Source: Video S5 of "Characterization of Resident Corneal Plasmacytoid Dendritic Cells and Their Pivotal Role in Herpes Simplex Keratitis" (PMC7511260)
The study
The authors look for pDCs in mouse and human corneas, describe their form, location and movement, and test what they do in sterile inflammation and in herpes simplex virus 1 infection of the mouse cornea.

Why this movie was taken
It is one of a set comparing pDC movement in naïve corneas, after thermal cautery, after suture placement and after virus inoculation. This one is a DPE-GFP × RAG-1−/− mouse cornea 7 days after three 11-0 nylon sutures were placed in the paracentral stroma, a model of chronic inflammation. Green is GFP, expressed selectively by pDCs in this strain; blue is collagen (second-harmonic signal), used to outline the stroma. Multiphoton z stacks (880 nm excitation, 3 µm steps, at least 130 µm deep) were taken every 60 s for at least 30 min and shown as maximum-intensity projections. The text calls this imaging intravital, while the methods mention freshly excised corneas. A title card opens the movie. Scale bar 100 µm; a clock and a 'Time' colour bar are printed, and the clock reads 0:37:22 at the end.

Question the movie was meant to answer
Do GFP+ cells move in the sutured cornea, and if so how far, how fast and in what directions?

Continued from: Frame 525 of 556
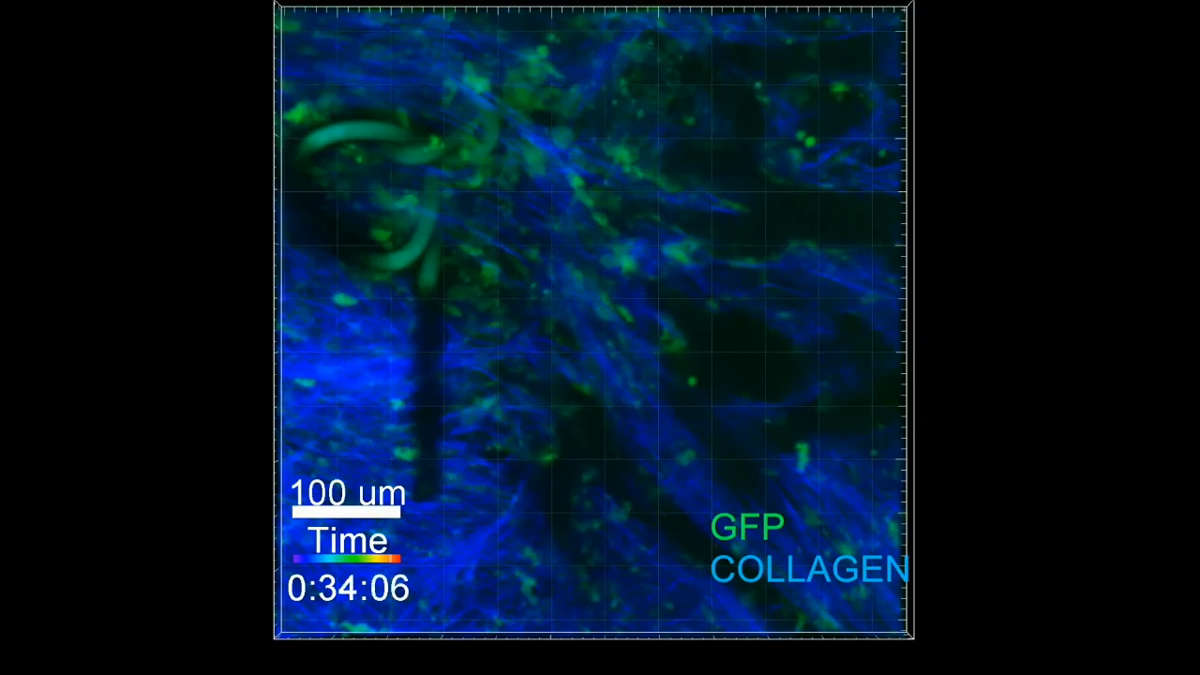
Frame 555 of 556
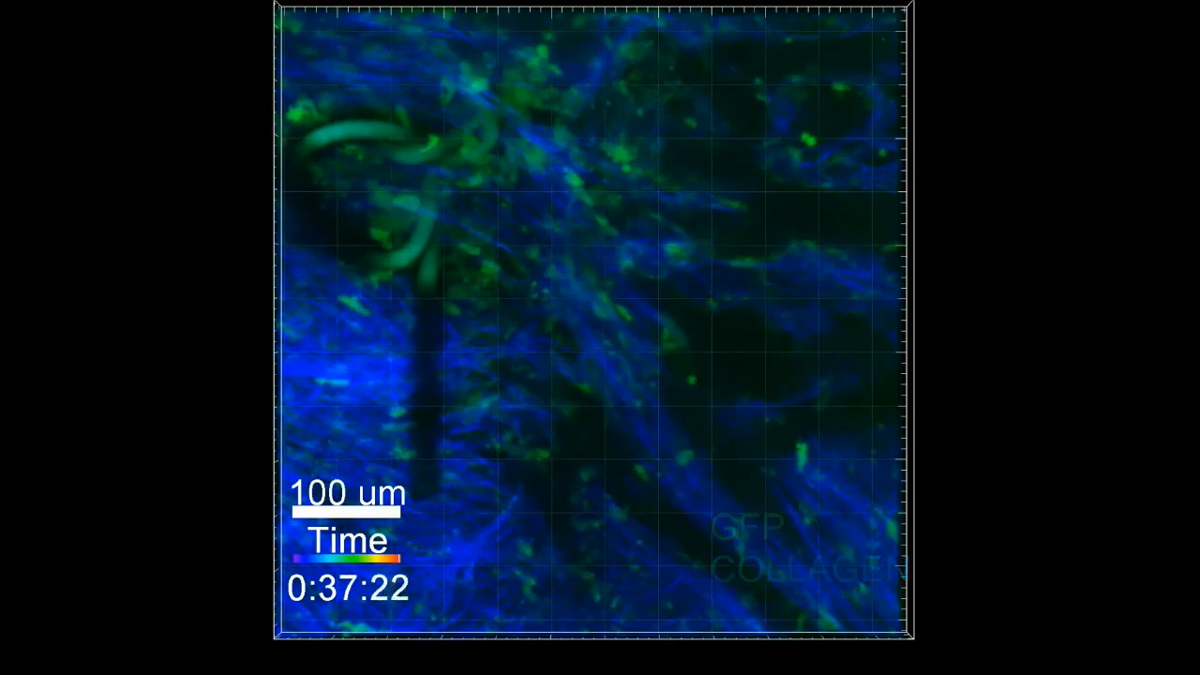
Two pDCs are still travelling at the end, while most of the population stays anchored. In the dense collagen across the straight shaft, a flattened pDC advances throughout the interval, about 24 µm at roughly 7 µm/min, and stretches thin in the last minute as its front runs ahead of its rear. The shaft moves less than 2 µm, the other way, so tissue drift cannot explain it. Its path follows the local fibres, so lamellae may be channelling it; a chemokine cue is possible but unproven. The second is the pDC that left its partner in the oblique bands: it turns, becomes a slim rod in the collagen-poor zone and covers about 25 µm, 7–8 µm/min, brightening in the last minute. It can be followed all along, so it is crawling and did not surface from another depth. A third pDC, nearer the suture loop, stretches and shifts by less than 10 µm.

The branched pDC beyond the oval gap, now rod-shaped, shortens slightly while its centre stays within about 2 µm, and the round pDC at the gap stays where it stopped. The paired round cells draw closer, from about 11 to 7 µm between centres, and overlap in projection.

Overall, a motile minority moves in runs and pauses without one shared direction.

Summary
A week into suture-driven sterile inflammation, GFP+ pDCs occupy the disturbed stroma both around the probable nylon and well away from it. Recruitment, retention or division could have produced this distribution, which the movie inherits at 0:00. Over 37 minutes most traceable pDCs stay anchored, including the cell beside the oval gap and the branched cell beyond it, whose centre shifts by only about 3 µm.

A minority crawl in runs and pauses, probably by actomyosin-driven amoeboid motility. One creeps about 40 µm along the oblique bands in the first 11 minutes and settles beside a stationary pDC. Another rounds up by 9:04, travels about 28 µm and stops by 13:25. From 16:41 a broad and a slender pDC overlap and move along the fibres to the edge of the field. Two small round pDCs make the fastest runs (20:19–22:29 and 30:28–32:39), and one pDC leaves its partner in the bands and travels about 60 µm after 26:51. RAG-1 loss means mature T and B cells are not needed for this movement.

Collagen signal beyond the suture falls to about a third by 20 minutes, partly recovers by 29 and falls again, with abrupt steps. Sampling depth is the likeliest cause, although the inert suture also dims by about a fifth, so some signal loss may be optical. Some cells that appear or vanish have probably not migrated.

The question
The movie answers partly. Some pDCs do move: runs cover about 12–60 µm, mostly at 3–8 µm/min, with short bursts near 13–15 µm/min by the round cells (frames 391–425 and 491–525). Of ten measured movers, four headed broadly toward the suture loop and six did not, so no shared direction is evident, although several pDCs in the dense collagen or beside the shaft approached it. The authors report a median of 4.2 µm/min after sutures, and pDCs elsewhere move similarly, about 7 µm/min in bone marrow and 5 µm/min in lymph nodes [PMC9648966].

In the study's naïve-cornea movie none of 50 tracks moved more than 15 µm in five minutes, against about 3% of 330 here at comparable sampling. That agrees with the authors' finding of only subtle naïve movement, but one movie each cannot prove it. The printed clock advances 22 s per image, not the stated 60 s; speeds here use the clock and would be about three times lower otherwise. Depth changes, crowding and projection hide axial travel, and the shaft itself shifts about 11 µm by the end. Population speed and directionality need drift-corrected 3D tracks.

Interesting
1. Several runs follow the local collagen fibres: the early crawler in the bands, the pair beyond the gap and the late pDC near the shaft, which also backs up and returns along the same line. Lamellae may channel pDCs. Confidence is moderate, because one long run crosses the bands instead. Comparing 3D track angles with second-harmonic fibre orientation, before and after mild collagenase treatment, would test it.

2. The two fastest runs, by small round pDCs, lie where collagen signal is sparse at the oval gap, while pDCs in dense collagen move more slowly. Matrix density may set speed. Confidence is low, because two cells and a depth-dependent collagen signal are thin evidence. Measuring speed against local collagen density in 3D would test it.

3. pDCs repeatedly end runs beside another GFP+ cell: the early crawler in the bands, the round cell at the gap's edge and the paired round cells after 34:06. One pDC later leaves such a pairing. They could be exchanging signals, or merely overlapping at different depths. Confidence is high for approach and low for contact. Isotropic 3D imaging of differently labelled pDCs, with contact durations compared against randomized tracks, would separate these.

